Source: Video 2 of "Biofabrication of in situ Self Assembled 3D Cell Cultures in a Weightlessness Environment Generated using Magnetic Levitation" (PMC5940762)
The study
The authors culture cells suspended between two magnets in a medium made paramagnetic with a gadolinium compound, as a ground-based way to simulate weightlessness. They test which gadolinium compounds and doses suit long culture, and how cells behave while levitated.

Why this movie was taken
To follow one levitated culture continuously during its first hours. D1 ORL UVA cells (bone marrow mesenchymal stem cell line) were put at 100,000 cells/ml (about 50 µl) in culture medium with 100 mM Gd-BT-DO3A, in a sealed square glass capillary (1 mm x 1 mm inside, 50 mm long) between the magnets. Mirrors at 45° give a side view on an inverted microscope. Greyscale transmitted light, with no fluorescent marker. Single view: adjacent tiles are stitched to cover the viewable channel length, so vertical seams are visible. One image every 15 min; the printed clock (h:min:s) runs from 00:00:00 to 09:45:00. A scale bar is at lower right; its value is not legible here.

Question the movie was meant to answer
How do the positions and arrangement of the levitated cells along the channel change, if at all, over about 10 h?

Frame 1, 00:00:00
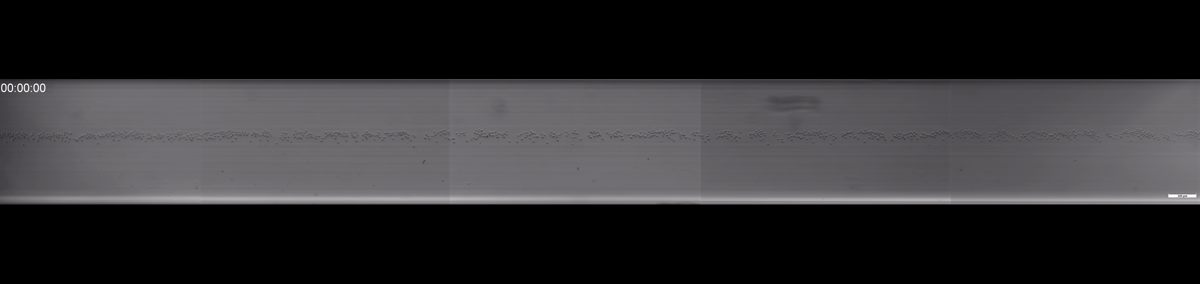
D1 cells are mouse bone marrow stromal cells that normally grip a surface through integrins, spread and crawl; here they hang in liquid with nothing solid to hold. Gd-BT-DO3A makes the medium more strongly attracted to the magnets than the cells are, so the medium displaces them toward the weak-field region between the two magnets. Each cell should settle where this magnetic push balances its weight minus buoyancy. That height depends mainly on cell density rather than size, so cells of similar density gather at one level. Without a substrate to pull on, their likeliest route to attachment is one another, probably through cadherins and secreted matrix. The movie tests whether they stay dispersed along the channel or come together over about 10 h, which also bears on whether they tolerate this gadolinium dose.

At clock zero the cells are already levitated, forming a thin band near mid-height along the whole viewable length and leaving the floor largely clear. Up close they are rounded and mostly individually resolvable, several cells deep, with small gaps and some neighbours close or overlapping in projection; no compact aggregates are evident. A few lie below the band, perhaps denser, damaged or still settling, which one frame cannot distinguish.

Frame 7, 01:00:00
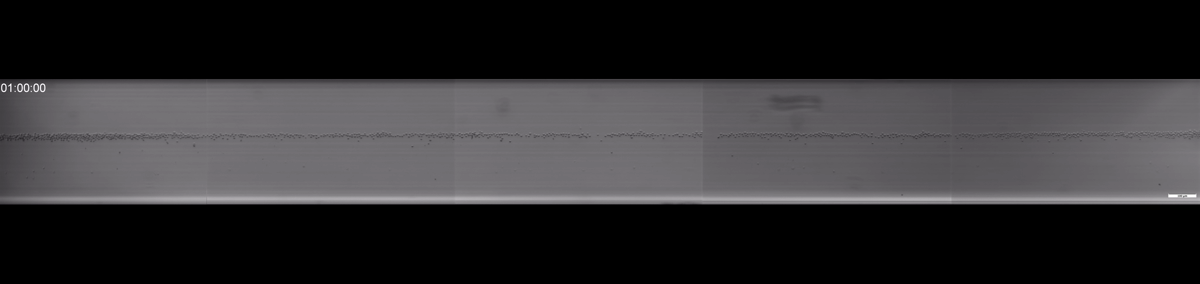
The cells are sharpening into a levitation line, probably because each is still approaching the height where magnetic push balances its effective weight. By 01:00 the band is about half as deep, roughly one to three cells, with most of the narrowing in the first 15 min. The narrow spread suggests that most cells have similar densities. Passive focusing explains this without motility, since the cells remain round and have no substrate to crawl on.

Along the channel, loose groups separated by gaps become clear at 15–30 min. Several drift together away from the densely populated end of the view, then slow. That end grows more crowded, perhaps as cells enter from outside the view. Residual flow or a field gradient along the channel could carry them; active migration is unlikely. By 01:00 many gaps have largely filled and individual cells are still resolvable, so the early groups were probably not firmly bonded. Alignment has increased contact opportunities, but stable adhesion is not yet evident.

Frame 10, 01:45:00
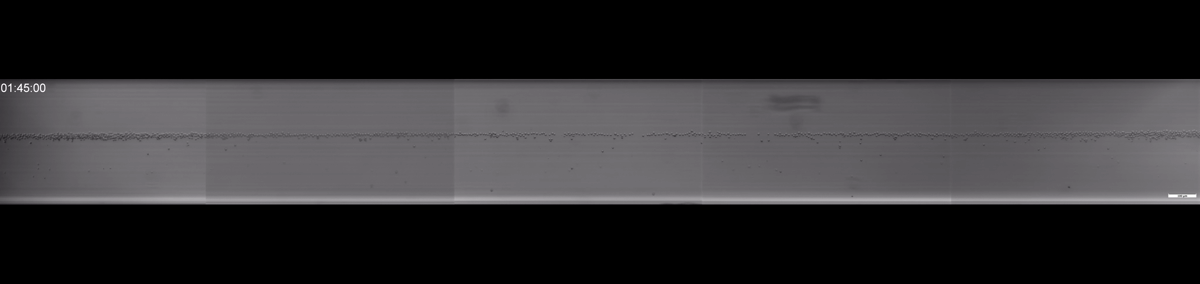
The levitated cells are packing closer within their line, while slow liquid flow probably carries them along the channel. In the middle, cells at the levitation height still drift away from the crowded end by roughly 0.1 mm every 15 min, judged against the 1 mm channel, whereas isolated cells near the floor move the opposite way, at first about 0.3 mm per 15 min, and slow. Opposite drift at two heights fits a weak recirculation in a sealed capillary, so flow is now more likely than a shared axial field gradient, and active migration less so. The far end of the view thickens too by 01:45, as expected if this drift delivers cells there.

One stretch thickens from loosely spaced cells to touching ones, with small clumps bulging below the line by 01:45. Adhesion may be starting there, but crowding alone could look the same.

Two cells just below that stretch appear to sink further, fastest after 01:15. They have probably become denser or lost membrane integrity; a leaky cell that admits gadolinium loses its magnetic lift. Most cells hold their height, so levitation remains stable.

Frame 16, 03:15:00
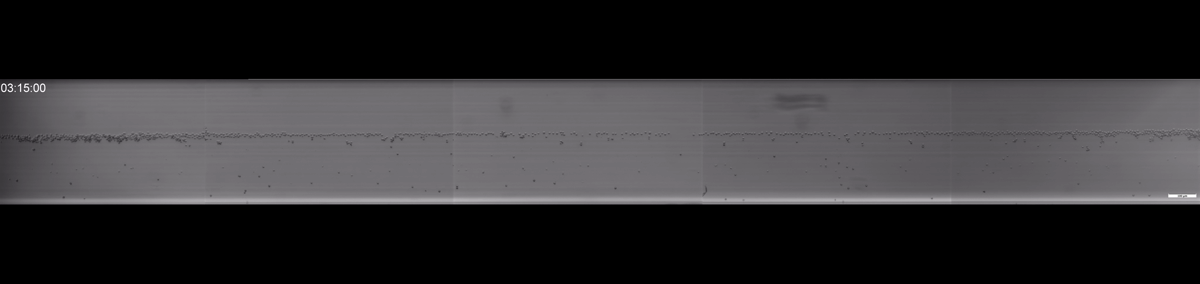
A minority of cells are losing levitation while the rest hold their height and cluster. From about 02:00–02:15, dark single cells and a few paired cells leave the underside of the line all along the channel; some stop just beneath it, while others sink, and dark bodies near the floor increase from one or two to more than twenty by 02:45. Sharper focus at 02:15 may exaggerate the onset, but descent continues afterwards. They sink at only about 0.1 mm per 15 min, whereas unsupported cells typically fall micrometres per second. Magnetic support is therefore probably fading gradually, as cells grow denser or slowly take up gadolinium through failing membranes; sudden lysis fits less well. Viability is not measured here.

At the crowded end, the lower side of the line gathers into dark, irregular clumps with thinner stretches between them. Several persist over successive frames, which favours early cell–cell adhesion, although denser cells collecting there could contribute. In mid-channel, a gap between levitated groups drifts progressively more slowly, while clumps nearer the crowded end turn back toward it from about 02:00, by 0.02–0.03 mm per 15 min. The carrying flow is probably dividing, and these slow speeds give neighbours longer contact.

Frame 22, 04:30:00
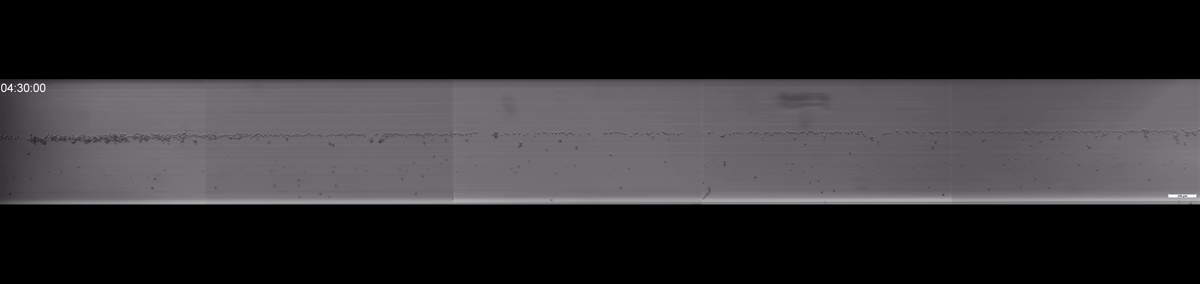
The levitated cells are consolidating into small aggregates, and the line is starting to break up between them. Several clumps of a few cells, in the line or just under it, stay together and nearly hold their depth for 75 min. Some change from ragged to compact, while an elongated one near the crowded end keeps changing outline, as a tumbling body would. Farther along, a single cell leaves the line at about 03:30, lies beside a small clump at 04:00 and is no longer separate by 04:15, so it apparently joins. Such persistence favours real adhesion, probably cadherin-mediated, over chance overlap.

The dense group at the crowded end shortens from both sides, just over 0.1 mm in all. Its outer end also parts from the looser cells beyond it: a break opens at 04:15 and widens by 04:30. Mid-channel, other gaps open as cells farther along drift the other way. Cell-generated contraction could contribute, but weak flow or field gradients probably carry separate groups, since faint bodies lower down drift opposite to the line above.

Some cells still sink, but clumps just beneath the line, and some small bodies lower down, hold nearly constant heights. The clumps probably have slightly higher density but remain magnetically supported.

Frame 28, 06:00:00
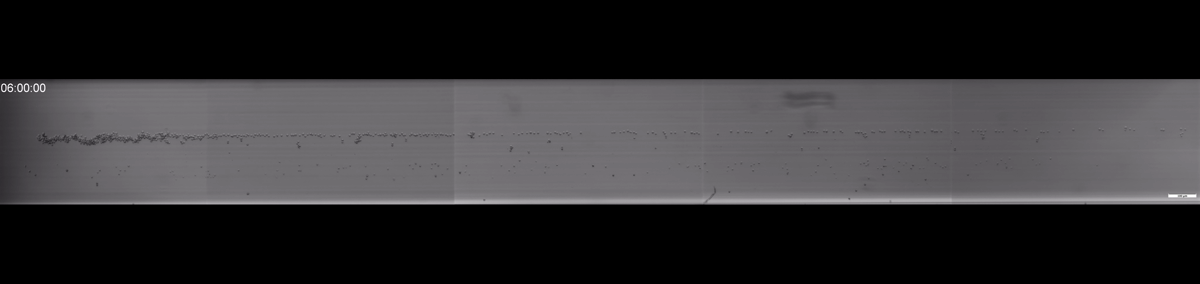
The levitated cells are being pulled into separate populations. Cells at the crowded end are packed into an increasingly continuous, wavy strand, which bows and changes its bends without coming apart. Its outer side becomes a free end: the break there widens to about 0.2 mm by 05:15 as the tip moves inward and the loose cells beyond move out of view. Unattached cells of similar density should settle flat, so the bending favours cell–cell adhesion, probably with buckling as neighbours push in. Single cells are still visible, so this is not yet a compact spheroid.

Elsewhere the line thins because its cells move apart: mid-channel cells creep toward the strand, while those at the opposite end leave faster and faster, most clearly after 05:15. Near the floor, bodies move inward from both sides, which suggests paired recirculation loops.

Beneath the strand, one dark cell sinks fastest around 04:45–05:15, then levels off about 0.15 mm lower. It has probably become denser or admitted some gadolinium, yet keeps magnetic support, although local flow could contribute. Many small bodies share a similar lower level, and more are seen there by 06:00, perhaps damaged cells or fragments, some carried in from outside the view.

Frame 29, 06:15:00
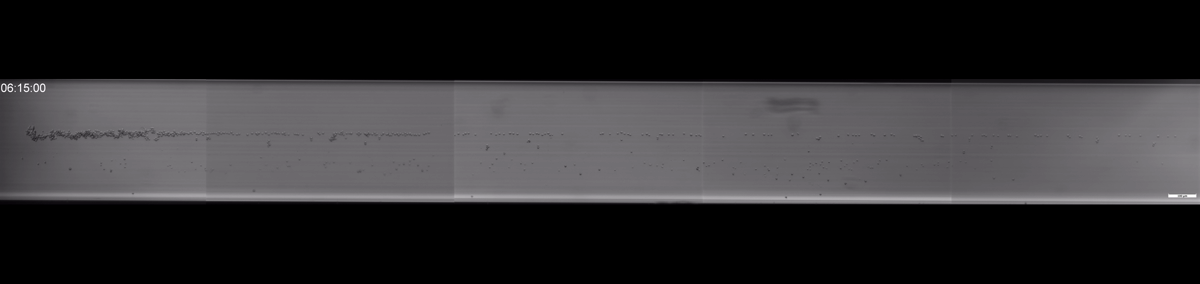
The crowded-end cells behave increasingly as one linked strand: its free end tilts into an upturned hook and the deepest bend farther along flattens, while the cells along it stay joined. Loose cells of similar density should relax back to one height, so bending without scattering strengthens the case for cell–cell adhesion, probably cadherin-based. Mid-channel cells still creep toward the strand, so pushing from arriving neighbours, local flow and cortical contraction could all fold it; passive buckling seems likelier than contraction because the strand does not clearly shorten. Cells remain individually visible, so compaction into a spheroid has not begun.

The strand's tip appears to travel about 0.1 mm outward, but marks on the glass shift slightly farther the same way and the view tilts by about half a degree, so the strand itself did not advance. Mid-channel cells move almost 0.1 mm beyond that shift, so their drift is genuine. Dark bodies lower down stay suspended, so magnetic support persists.

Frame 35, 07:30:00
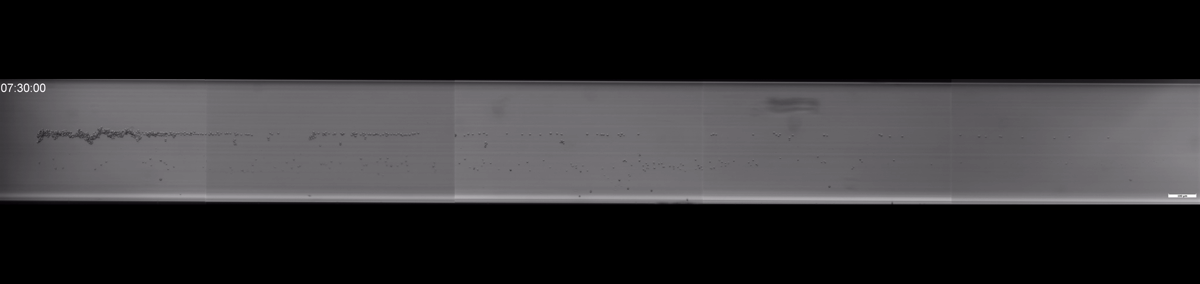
The crowded-end cells now move as one joined, flexible body. The strand's free end loses its upturned hook by 06:45, turns up again at 07:15, then points down at 07:30, yet its cells stay together. Such swings fit an adherent chain buckling or rolling in weak flow; 15-min sampling and one side view cannot separate these. Permanent marks on the view stay put, so the end's retreat of just under 0.1 mm toward the rest of the strand is real. The dense stretch is therefore shortening slightly, which makes contraction more plausible than I suggested earlier, though folding or converging flow would suffice. It is not yet a spheroid.

Around mid-channel the levitated population keeps separating: cells on one side drift toward the strand, those beyond leave faster, up to about 0.6 mm per 15 min, depleting the far end. One clump just under the line slows, stalls at 07:00–07:15 and by 07:30 reverses away from the strand, so the divide is moving strandward; a passively carried clump explains this better than migration. Lower bodies move inward from both sides, supporting paired recirculation. Most cells hold their height, so magnetic support persists.

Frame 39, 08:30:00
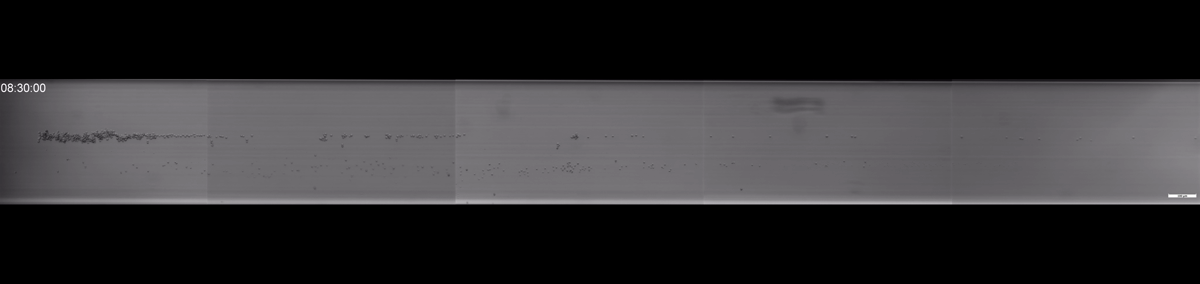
The strand is shortening and evening out into a cord several cells deep. The downward kink of its sharp bend goes by 07:45, the remaining step flattens by about 08:15, and the dense stretch's inner edge advances by roughly 0.15 mm, mostly by 08:15. The free end moves back out by 07:45 and then changes little, so its earlier retreat was weak evidence for contraction; folding of arriving cells into the cord is likelier. Short rows of a few cells project above or below it and differ in each frame. Unattached cells should return to their level, so these rows are probably adhesive chains that swing and fold in. Compaction is still incomplete.

Mid-channel, one levitated clump stays intact while accelerating from about 0.15 to 0.45 mm per 15 min and overtaking a clump just below it: adhesion holds against stretching, sheared flow. The divide between opposite drifts has shifted toward the strand. Lower-level bodies converge into a denser patch, consistent with recirculation, without establishing adhesion there.

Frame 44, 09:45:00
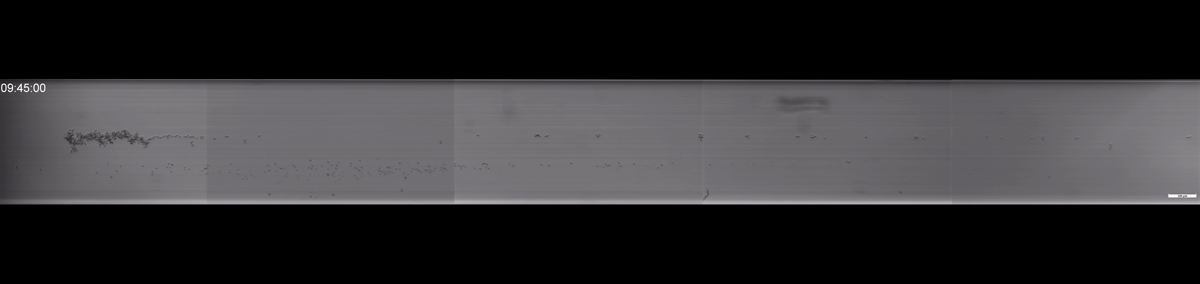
The joined cells are shortening into a thicker cord, and adhesion probably now does more of the work. The dense stretch loses roughly a quarter of its length, from about 0.95 to 0.7 mm, mainly as its free end retreats by about 0.15 mm after allowing for the slight shift of fixed marks. The inner edge advances less than 0.1 mm, mostly by 09:00, and few new cells arrive, so folding of arriving cells explains less than I suggested. Cells may be increasing mutual contacts, helped by cortical actomyosin tension, though flow folding a flexible cord could suffice. In acoustic levitation, sheets of mesenchymal stem cells round into spheroids over about 10 h, whereas beads do not (PMC8052426). The inner end kinks up at 09:30 and dips by 09:45; cells remain resolvable, so no smooth spheroid has formed.

Mid-channel groups accelerate away, one reaching about 2 mm per 15 min, which opens a long gap beside the cord's thin tail. The lower patch disperses toward the cord, so it was gathered by flow rather than bound. After 9.75 h, most visible bodies remain levitated; viability is still unmeasured.

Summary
D1 stromal cells normally anchor to a surface. Here the gadolinium medium, drawn more strongly to the magnets than the cells are, pushes them to a height where magnetic lift balances their effective weight. At 00:00 they already form a loose mid-height band along the view. By 01:00 it narrows to roughly one to three cells deep, as expected for passive focusing of cells with similar density. From about 02:00–02:15 a minority sink slowly, and small bodies suspended at a lower level, few at first, become many by 06:00. Small groups persist by 03:15–04:30, suggesting adhesion. From about 02:00 levitated cells near the crowded end turn back toward it while those farther along move away, and at 04:15 the dense group breaks from the loose cells outside it. By 06:00 it is a wavy strand that bends without scattering. Opposite drifts at two heights suggest weak recirculation, which probably brings some cells to the strand and carries others out of view. Between 08:30 and 09:45 the strand shortens from about 0.95 to 0.7 mm and thickens into a cord, with cells still resolvable.

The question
The arrangement changes greatly. A nearly continuous band (00:00) becomes a thin line thickened at both ends of the view (01:45), then a dense strand at one end with sparse cells elsewhere (06:00, 07:30), the other end having emptied, and finally a short, thick cord, a few isolated groups and a dispersed lower population (09:45). Levitation height stays nearly constant for the main population; most movement is along the channel. The movie answers the positional question clearly for the visible length, but the mechanism only partly. Bending without scattering supports cell–cell adhesion, yet flow, crowding and contraction remain entangled. Cells cross the view's ends, sampling is every 15 min, the view itself shifts by about 0.13 mm at 06:15, and one culture without controls cannot establish viability or gadolinium tolerance. In neuroblastoma cells, 100 mM of the same compound (gadobutrol) lowered viability but left it above 50% at day 7 (PMC10993277).

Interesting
First, a second population levitates roughly 0.25 mm below the main line. About 20 bodies are there in the first hour, and their number rises once cells begin sinking, to well over 100 by 06:00. These may be denser, damaged or gadolinium-loaded cells, or fragments, and some drift in from outside the view. The separate level is clear; its identity is a guess. Membrane-integrity and apoptosis dyes, with density-calibrated beads, would test it.

Second, the cord shortens and thickens late, when few cells are arriving. Actomyosin tension or growing cadherin contacts could begin aggregation this way, though flow could fold a flexible chain. Mesenchymal stem cells in acoustic levitation round into spheroids over about 10 h, which beads do not (PMC8052426). I am moderately confident of adhesion, less so of contraction. Blebbistatin, cadherin-blocking antibodies and fixed cells, imaged every minute, would separate these.

Third, levitated cells diverge mid-channel while lower bodies drift the opposite way. One clump creeps toward the strand, stalls near 07:00 and is then carried away ever faster, as a passive body would be. Recirculation, perhaps thermal or from an imperfect seal, could decide which cells meet and mimic migration. I am fairly confident of flow, unsure of its cause. Inert beads matched in density and magnetic susceptibility, with temperature control and checked seals, would test this.

